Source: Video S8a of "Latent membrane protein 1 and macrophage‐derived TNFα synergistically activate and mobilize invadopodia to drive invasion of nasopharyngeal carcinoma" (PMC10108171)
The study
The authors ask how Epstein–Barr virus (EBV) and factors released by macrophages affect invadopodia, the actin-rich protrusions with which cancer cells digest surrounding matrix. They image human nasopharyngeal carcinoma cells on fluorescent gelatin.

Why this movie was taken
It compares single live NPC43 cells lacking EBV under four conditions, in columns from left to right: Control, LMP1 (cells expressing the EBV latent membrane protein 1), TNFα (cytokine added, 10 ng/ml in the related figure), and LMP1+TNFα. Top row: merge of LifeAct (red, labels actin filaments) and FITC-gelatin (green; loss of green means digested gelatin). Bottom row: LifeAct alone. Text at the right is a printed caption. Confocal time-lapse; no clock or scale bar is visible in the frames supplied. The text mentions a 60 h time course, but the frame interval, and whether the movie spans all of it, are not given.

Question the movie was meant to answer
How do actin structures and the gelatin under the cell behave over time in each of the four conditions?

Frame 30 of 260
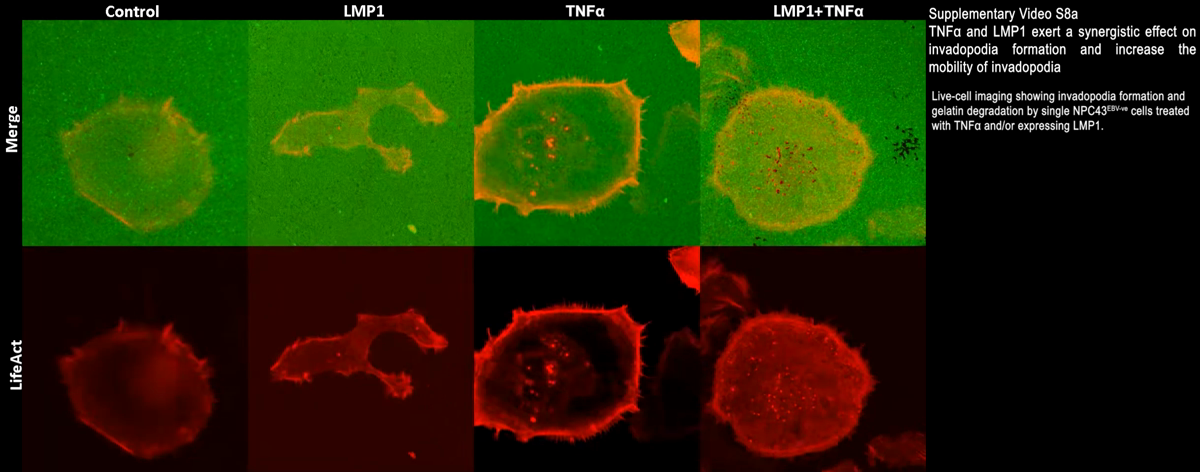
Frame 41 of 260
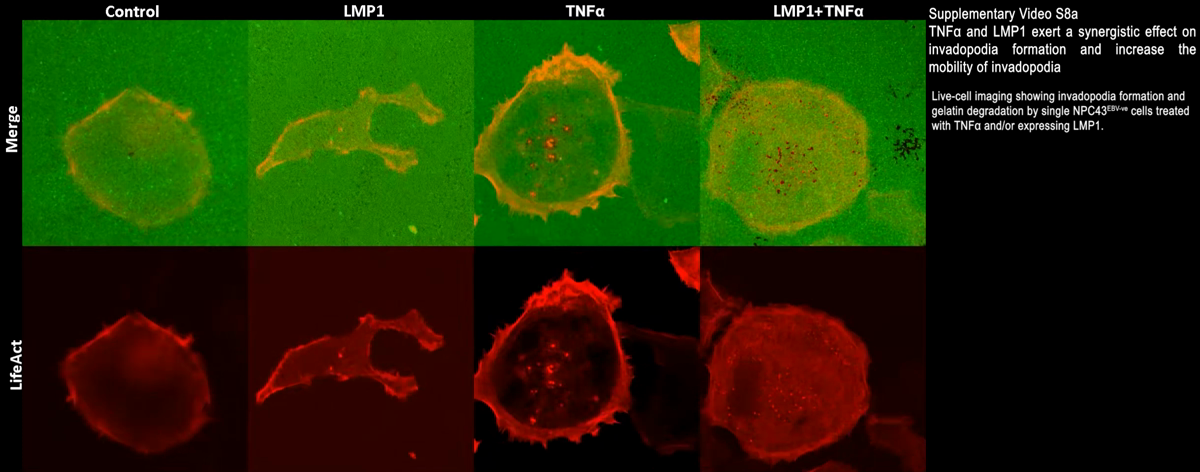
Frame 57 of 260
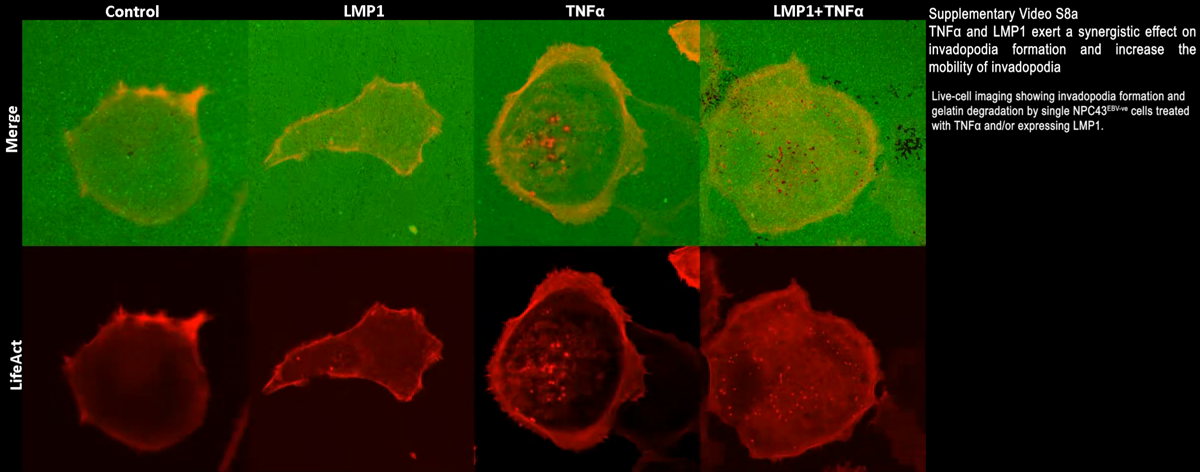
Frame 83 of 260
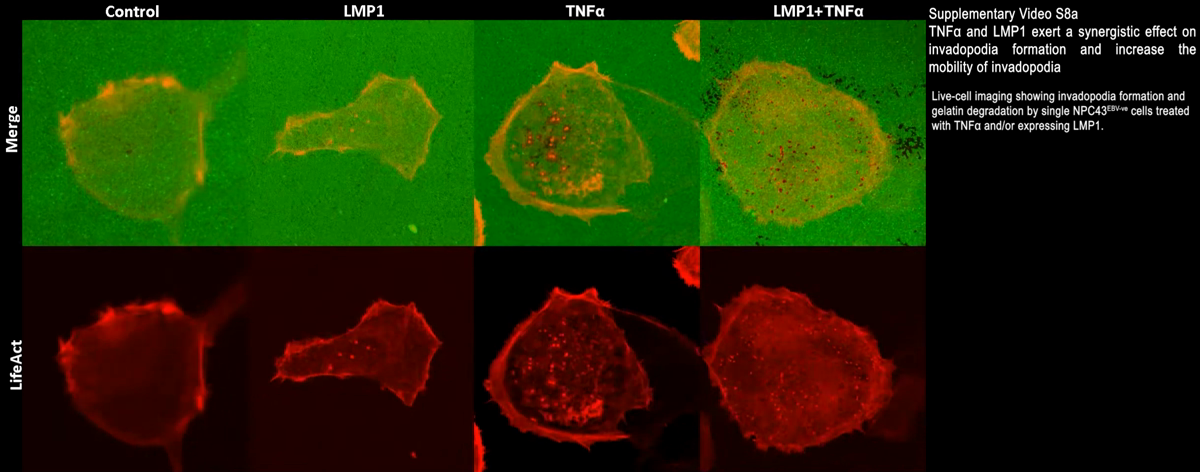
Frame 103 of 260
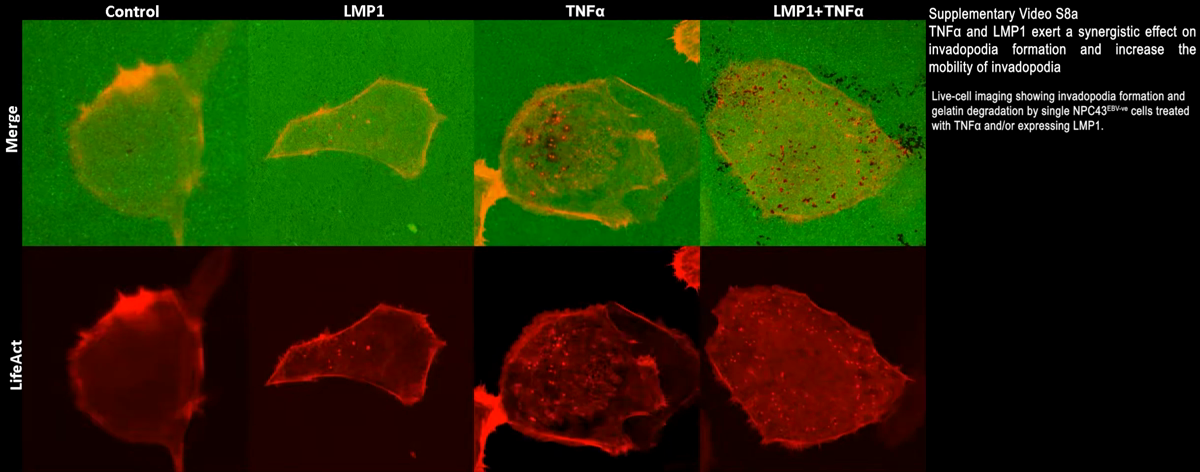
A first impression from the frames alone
Recurrent actin waves travel around a fixed field of digesting puncta without marking the gelatin. Seen: LifeAct patches ignite repeatedly at different flanks (for example about frames 23, 60-67, 75 and 83-89), break into bands or fine dots and fade. At frame 67 a patch borders a LifeAct-dark hollow. The brightest puncta persist over pits, while gelatin under the passing patches stays fluorescent. Known: ventral Arp2/3 waves occur in other cells. Inference: one membrane may hold two actin regimes, one excitable and non-digesting, one stable and digesting. The dark hollow may be a refractory zone, and the waves may be steered around the puncta.

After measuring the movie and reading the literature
Brief actin flares that leave no digestion mark
In one TNFα-treated cancer cell, bright actin patches flare up and disperse within one or two movie images without measurable gelatin loss, while small stationary actin dots in the same cell sit over digested pits; the movie is too slow to show that the flares are travelling waves.

First, what could not be shown. Travel, ventral position, excitability and a role for TNFα all need faster imaging, a z-stack or TIRF, a lipid reporter, and more cells. None is available; everything below is one cell.

That cell does two different things with actin. A few bright puncta sit still and the gelatin beneath them darkens into pits. In the same interior, larger patches light up and are soon gone.

The patches are real. A detector that ignores persistent structures flags 47 in 32 of 83 distinct images, a few at edges. Averaged over 12 onsets, excess actin peaks at the ignition point, is broader one image later, and is back to baseline after two. The spread is modest, its outer part is weak statistically, and the maximum stays at the centre. The clearest bout, frames 32-37, goes from one compact spot to dots over the right flank to bands at top and bottom.

"Waves travelling around the puncta" is not supported. One file frame in five is a repeat, and matching Fig 5D to the movie puts distinct images about 17 min apart (inference). Known ventral waves move 1.6 µm/min and last minutes, so their travel would be missed. There is no preferred rotation and no refractory dip. Patches lie slightly farther from pits than the interior does, untested for significance, yet two flare within or beside the pit field. The patch site at frame 67 was dim in the two preceding images, and the hollow beside it brightened in the next.

The gelatin claim holds within limits. In 26 measurable patch images, patch sites changed by about +1 grey level relative to matched interior, while pit pixels, selected for darkening, lost 26. Short dwell alone could explain this; missing proteases are not shown.

The pattern is known in kind. EGF or active ARF6 makes breast carcinoma cells form ventral actin rosettes that expand, vanish in minutes and do not mark gelatin. What is left as new is coexistence with digesting puncta in one TNFα-treated cell. Macropinosome cups or dorsal ruffles are the main rival.

A TNFα link is open. Control and combined-treatment cells gave almost no detections although injected patches were recovered, but the LMP1 mask failed, and the detector fired nearly as often in the M2-medium cell of S1 (63 in 170 images, against 55 in 125), mostly uninspected. The viewed S2 frames show no clear equivalent. The paper pictures two flares in Fig 5D without comment; I found no mention in the passages read.

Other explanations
1) Macropinosome cups / circular dorsal ruffles caught in the section (0.3). For: compact bright blobs at f20, 22, 32, 67, 75; round dark vacuole-like holes in the same cell; short life. Against: dispersal into fine dots in the puncta plane and extended arcs (f33, f60). Deciding test, a z-stack or TIRF, cannot be run here.
2) Bursts of short-lived precursor invadopodia that fail to mature (0.15). For: patches break into fine dots; control invadopodia live 0.3 h (Fig 2C legend). Against: larger than any punctum, no measurable digestion. May overlap with the main reading.
3) Focus or display change (0.05). Flares are local and asymmetric while neighbouring features stay sharp; the dark crescents could be membrane leaving the plane.
TNFα as cause: cannot tell. Detections per usable image: S8a TNFα 55/125 (0.44), Control 5/208, LMP1+TNFα 4/208, with injected patches recovered 52/52 in each of the latter two. But n = 1 cell per condition, the Control interior is hazy, and the LMP1 mask failed. Against specificity: the detector also fired in S1 M2 63/170 (0.37), S2 TNFα 29/188, S6 LMP1 26/158, S1 M1 11/170, S1 M0 9/170. The one example plotted per column sat at an edge, neighbour or cell-reshaping site, but the rest were not checked, so these rates neither confirm nor exclude flares there.

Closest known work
PMC4370635 (opened by passages), the nearest: MDA-MB-231 breast carcinoma cells with ARF6T157N or EGF form ventral F-actin/cortactin rosettes that expand as waves, disassemble in minutes and are not associated with gelatin degradation, contrasted with long-lived invadopodia. Same: carcinoma cell on gelatin, transient actin bursts, no digestion. Differs: other cell type and trigger; ventral position shown there by TIRF; in the passages read, rosettes and invadopodia were contrasted between cell populations. Left as new: both coexisting in one TNFα-treated nasopharyngeal carcinoma cell (n = 1).
PMC3206032 (opened by passages): U2OS ventral F-actin waves, 1.61 µm/min, integrin-coupled, stated to be unrelated to podosomes/invadopodia. Differs: no TNFα, no gelatin digestion assay seen in passages read.
PMC10108171 (source, opened): stationary digesting puncta; flares not mentioned in passages read.

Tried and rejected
Circulation (angular cross-correlation nearly symmetric). Trailing refractory zone (no undershoot; patch site dim before its flare). A rhythm on the right flank: no peak at the 3-4 image lag suggested by eye; a lag-6 bump of 0.50 in only 4 boxes was not tested separately, and the all-box lag-6 value was within the shuffle range. Steering around puncta: small lean only, untested for significance. First detector discarded because its mask took in the neighbour cell and rim; replaced in a check. Gelatin read during a flare is invalid because LifeAct also brightens the displayed green channel, so before/after windows were used. Frame-to-frame closeness (29 px vs 50 px shuffled) was not taken as proof of travel, since patches can re-ignite nearby. Not run for lack of calls: per-onset spread count and inspection of every detection in S1, S2 and S6.

